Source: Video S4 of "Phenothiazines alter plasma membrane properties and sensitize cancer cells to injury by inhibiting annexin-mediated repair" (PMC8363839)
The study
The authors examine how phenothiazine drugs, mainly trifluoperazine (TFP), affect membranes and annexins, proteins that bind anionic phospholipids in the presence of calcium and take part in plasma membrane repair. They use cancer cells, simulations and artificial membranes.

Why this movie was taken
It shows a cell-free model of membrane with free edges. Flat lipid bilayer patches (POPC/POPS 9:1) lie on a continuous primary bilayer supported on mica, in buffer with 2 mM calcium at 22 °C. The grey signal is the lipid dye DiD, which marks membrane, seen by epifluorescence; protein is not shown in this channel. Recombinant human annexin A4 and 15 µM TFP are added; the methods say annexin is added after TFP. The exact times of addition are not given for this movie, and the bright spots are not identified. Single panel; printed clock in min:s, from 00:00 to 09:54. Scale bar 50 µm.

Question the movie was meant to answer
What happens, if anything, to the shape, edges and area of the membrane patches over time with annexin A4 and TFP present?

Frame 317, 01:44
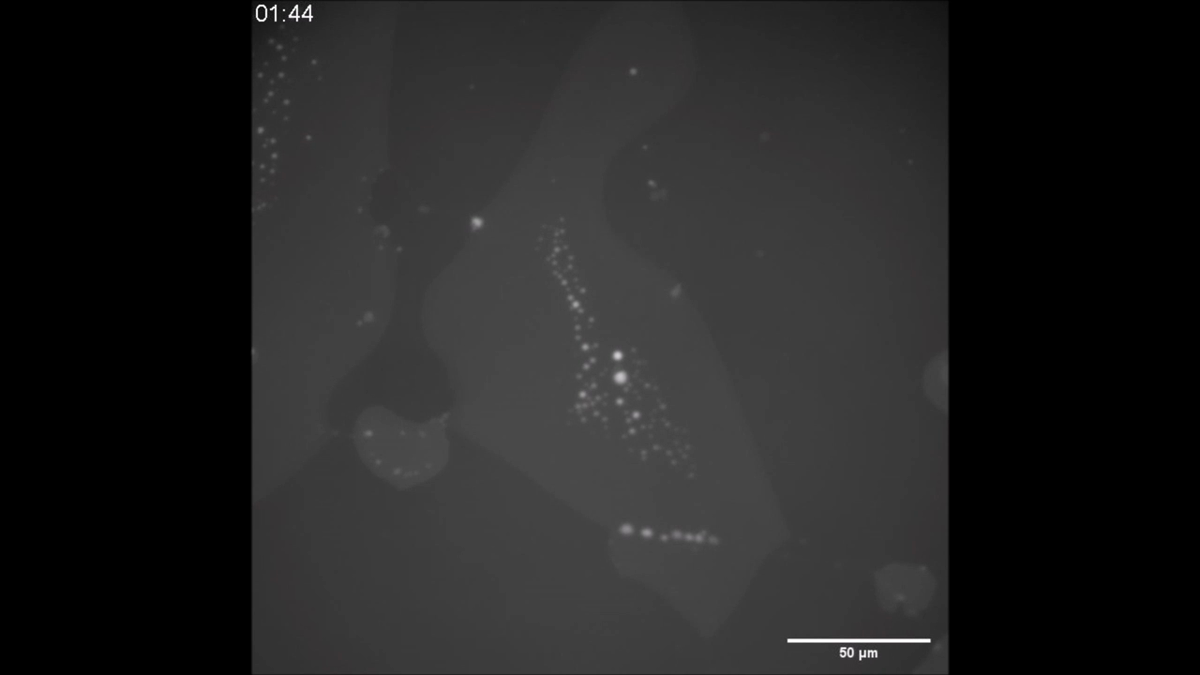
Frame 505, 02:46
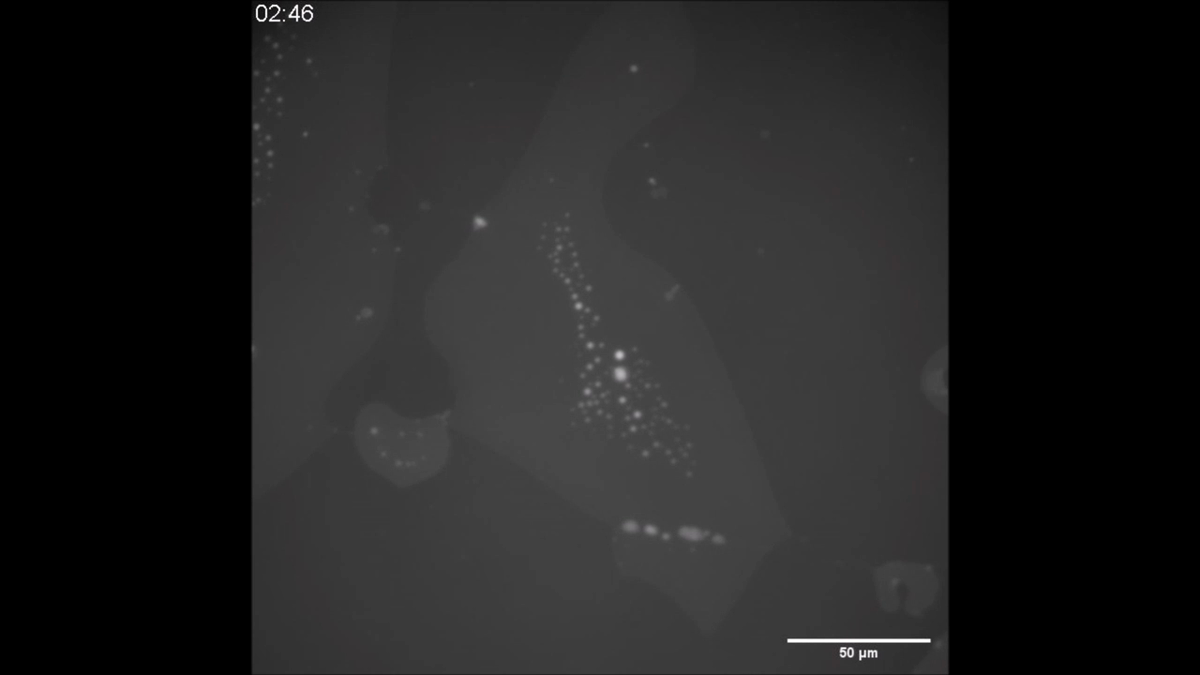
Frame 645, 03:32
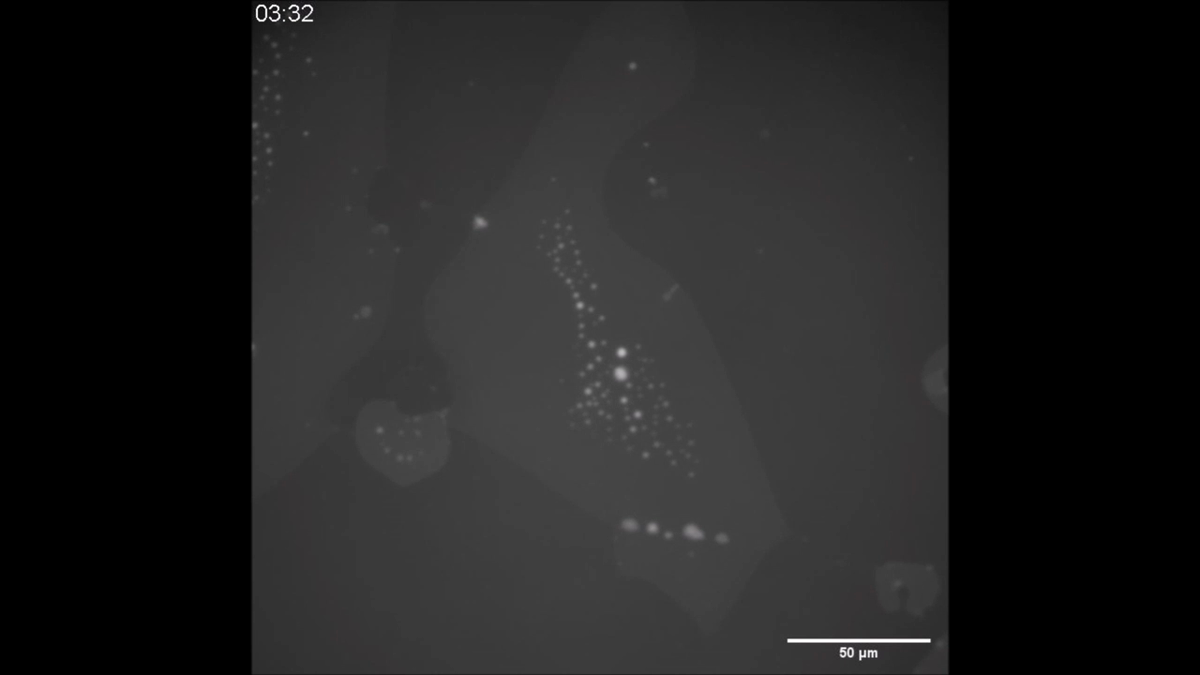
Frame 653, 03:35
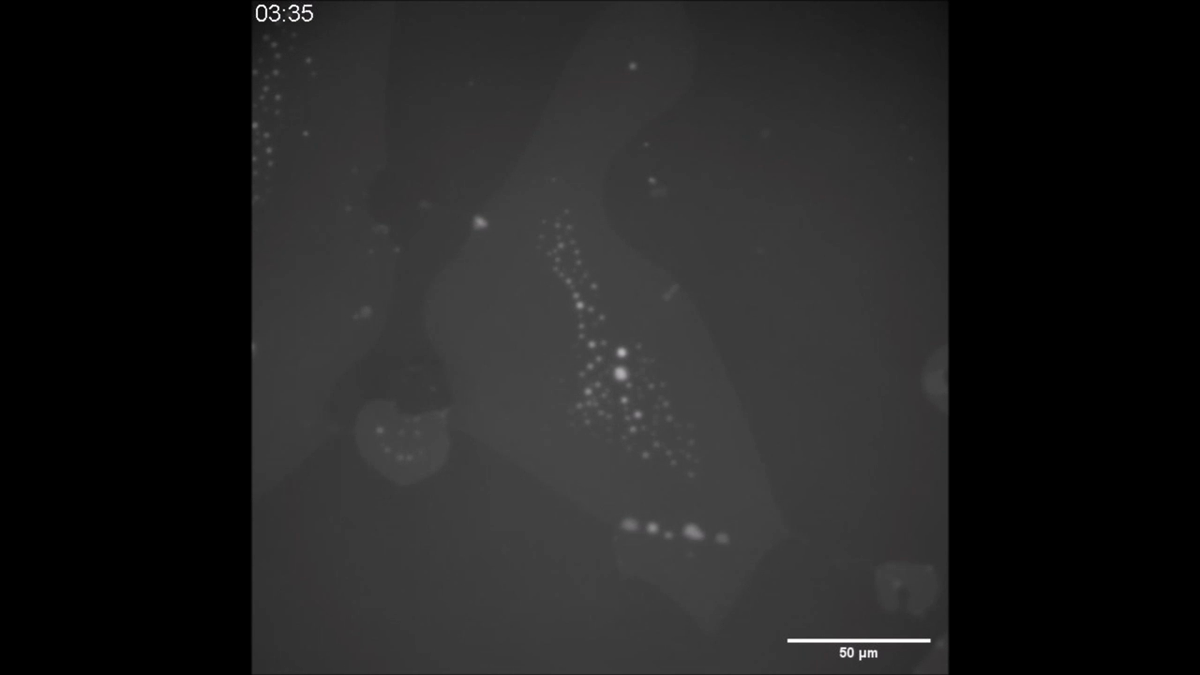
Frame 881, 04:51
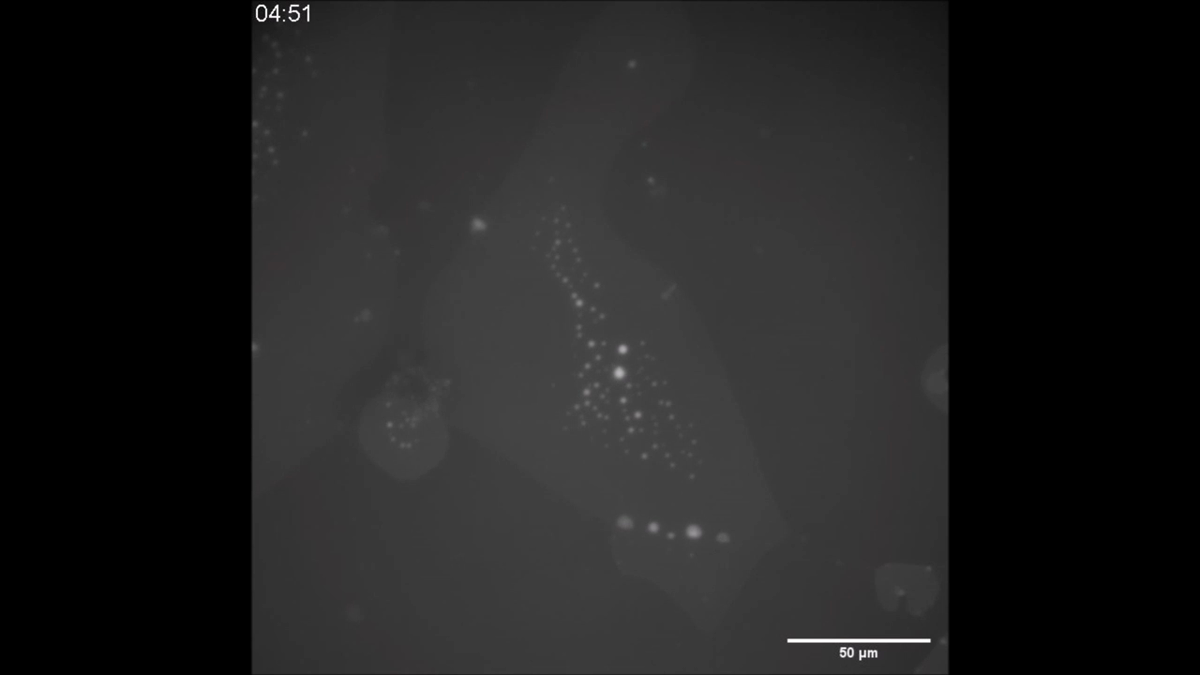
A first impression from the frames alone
Separate patches open or retract, then reverse on a shared schedule. Edges retract and clefts open until about 03:00, stall, then partly reverse between about 04:00 and 07:21. The lower-right cleft closes, the right-margin patch refills and the left neighbour re-advances. Patches tens of micrometres apart share this timing, which suggests a transient cue across the field rather than local accidents. Possible cues are a mixing pulse of annexin, TFP or calcium followed by dilution, or lipid redistribution after TFP insertion. Irreversible annexin rolling alone would not predict reversal. The common cue is inference.

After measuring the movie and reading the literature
Some membrane edges retreat, then spread again
In one film of membrane patches with annexin A4 and the drug TFP, three of five patches had an edge that pulled back for about two and a half minutes and then spread forward again, at similar but not identical times, while the other two patches did not clearly do so.

First, what could not be tested. There is no annexin channel, no logged addition time, no TFP-only or buffer-only film and no second film of annexin A4 with TFP. The call budget is spent. What follows is one film; the cause is untested.

In that film, 3 of 5 patches have an edge that retreats and returns. At lower right a bright tip moves 13 µm inward from about 1 min, opening a cleft; it turns at 173 s and recovers 79% of the distance. The large left layer retreats about 4-6 µm, turns at 152-193 s at three heights, and ends beyond its start. At the right margin a bright fold is furthest in at about 150-200 s and is out by about 500 s; this one is cut by the frame and less well measured. The turns are flat, and 10% of the return is reached at 201-242 s, so the first reader's stall and visible reversal near 04:00 are roughly right.

Two of five patches do not clearly follow. The central patch's right edge only recedes, and its left edge at one height moves and stays; another height and its bright spots partly return, but noisily. The small left patch only spreads. The lower-right patch's total area also ends below its start, perhaps through bleaching. A schedule shared by the whole field is thus too wide a claim.

Rigid drift is excluded by opposed landmark motions. A defocus at 213.8 s falls after the lower-right turn but near the time the return becomes obvious, so it may have contributed.

The first reader took annexin rolling to be irreversible. The nearest paper I opened, PMC9800579, reports partial unrolling after annexin A4 rolling and ascribes it to annexin on the outside of the roll. TFP alone enlarges patches over 15 min and weakens binding. I favour weak curling followed by relaxation, at about 0.45. Against it, the central margin recedes when drug expansion should push it out, and annexin A4 alone shows no unrolling by eye to 08:20. A transient pulse needs identical cues to give different turns and is less likely, at 0.15.

None of 3 other films shows the cycle clearly; S2 is inconclusive. The source paper does not describe it: the text says 'completely inhibited', while Fig. 3C's mean area falls to about 0.82 without recovery by 300 s. What remains new is narrow: return of some edges in one film with TFP.

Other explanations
1. Transient field-wide cue (annexin, TFP or calcium pulse, then dilution). For: 3 of 5 patches turn at about 144-193 s. Against: 2 of 5 do not; turn times differ along one edge (152-193 s, non-overlapping intervals for two heights). Concentrations unknown. Likelihood 0.15.
2. The event at 213.8 s (refocus, touch or addition) caused or sped the return. For: 10% of the return is reached at 201-242 s, around this event; one left-edge interval (123-232 s) includes it. Against: the lower-right turn (168-180 s) and two left-edge turns (to 170 and 202 s) come before it. It cannot be the first trigger there, but may have contributed. Likelihood 0.1.
3. TFP asymmetry: insertion in one leaflet bends edges, then equilibrates. Against: the methods add annexin after intercalation; Fig. 4 shows expansion without prior retreat. Not tested here. Likelihood 0.15.
4. Flow or exchange between stacked layers. For: left layer advances as central margins recede; granules gather in the basin from about 210-240 s. Against: the other two reversing patches are far away. Likelihood 0.1.
5. Drift, focus or bleaching alone. Against: opposed motions and a cleft that opens and closes. Likelihood 0.05.

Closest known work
PMC9800579 (opened, passages) is nearest: ANXA4-rolled patches partially unroll after maximal rolling, attributed to annexin binding the outer roll surface. Same: ANXA4, this type of patch, retreat then partial return. Different: no TFP and complete rolling first. Left as new: only that edges return, some past their start, in one film with TFP, after short retreat rather than full rolling.
PMC6037701 (opened, passages) and PMC5696365 (opened, passages): annexin shapes and ANXA4 rolling; no return in the passages read.
PMC8363839 (source, opened): TFP area expansion, reduced binding.
PMC10701681, PMC9097520 and PMC12735085: search entries only, not opened.

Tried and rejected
Rigid drift (opposed motions). The 03:34 event as first trigger of the lower-right turn, though not as a contributor. First right-margin area traces and lower-border traces failed from bad thresholds or faint edges and were not used; one of them, the dark opening, gave a peak at 103 s that disagrees with the others. Phase-correlation tracks of sparse regions were meaningless. Half-maximum edges in S2 were inconclusive. ANXA4 alone was not tracked. A literature search on transient area change by amphiphilic drugs was refused because the calls had run out, as was opening PMC10701681.

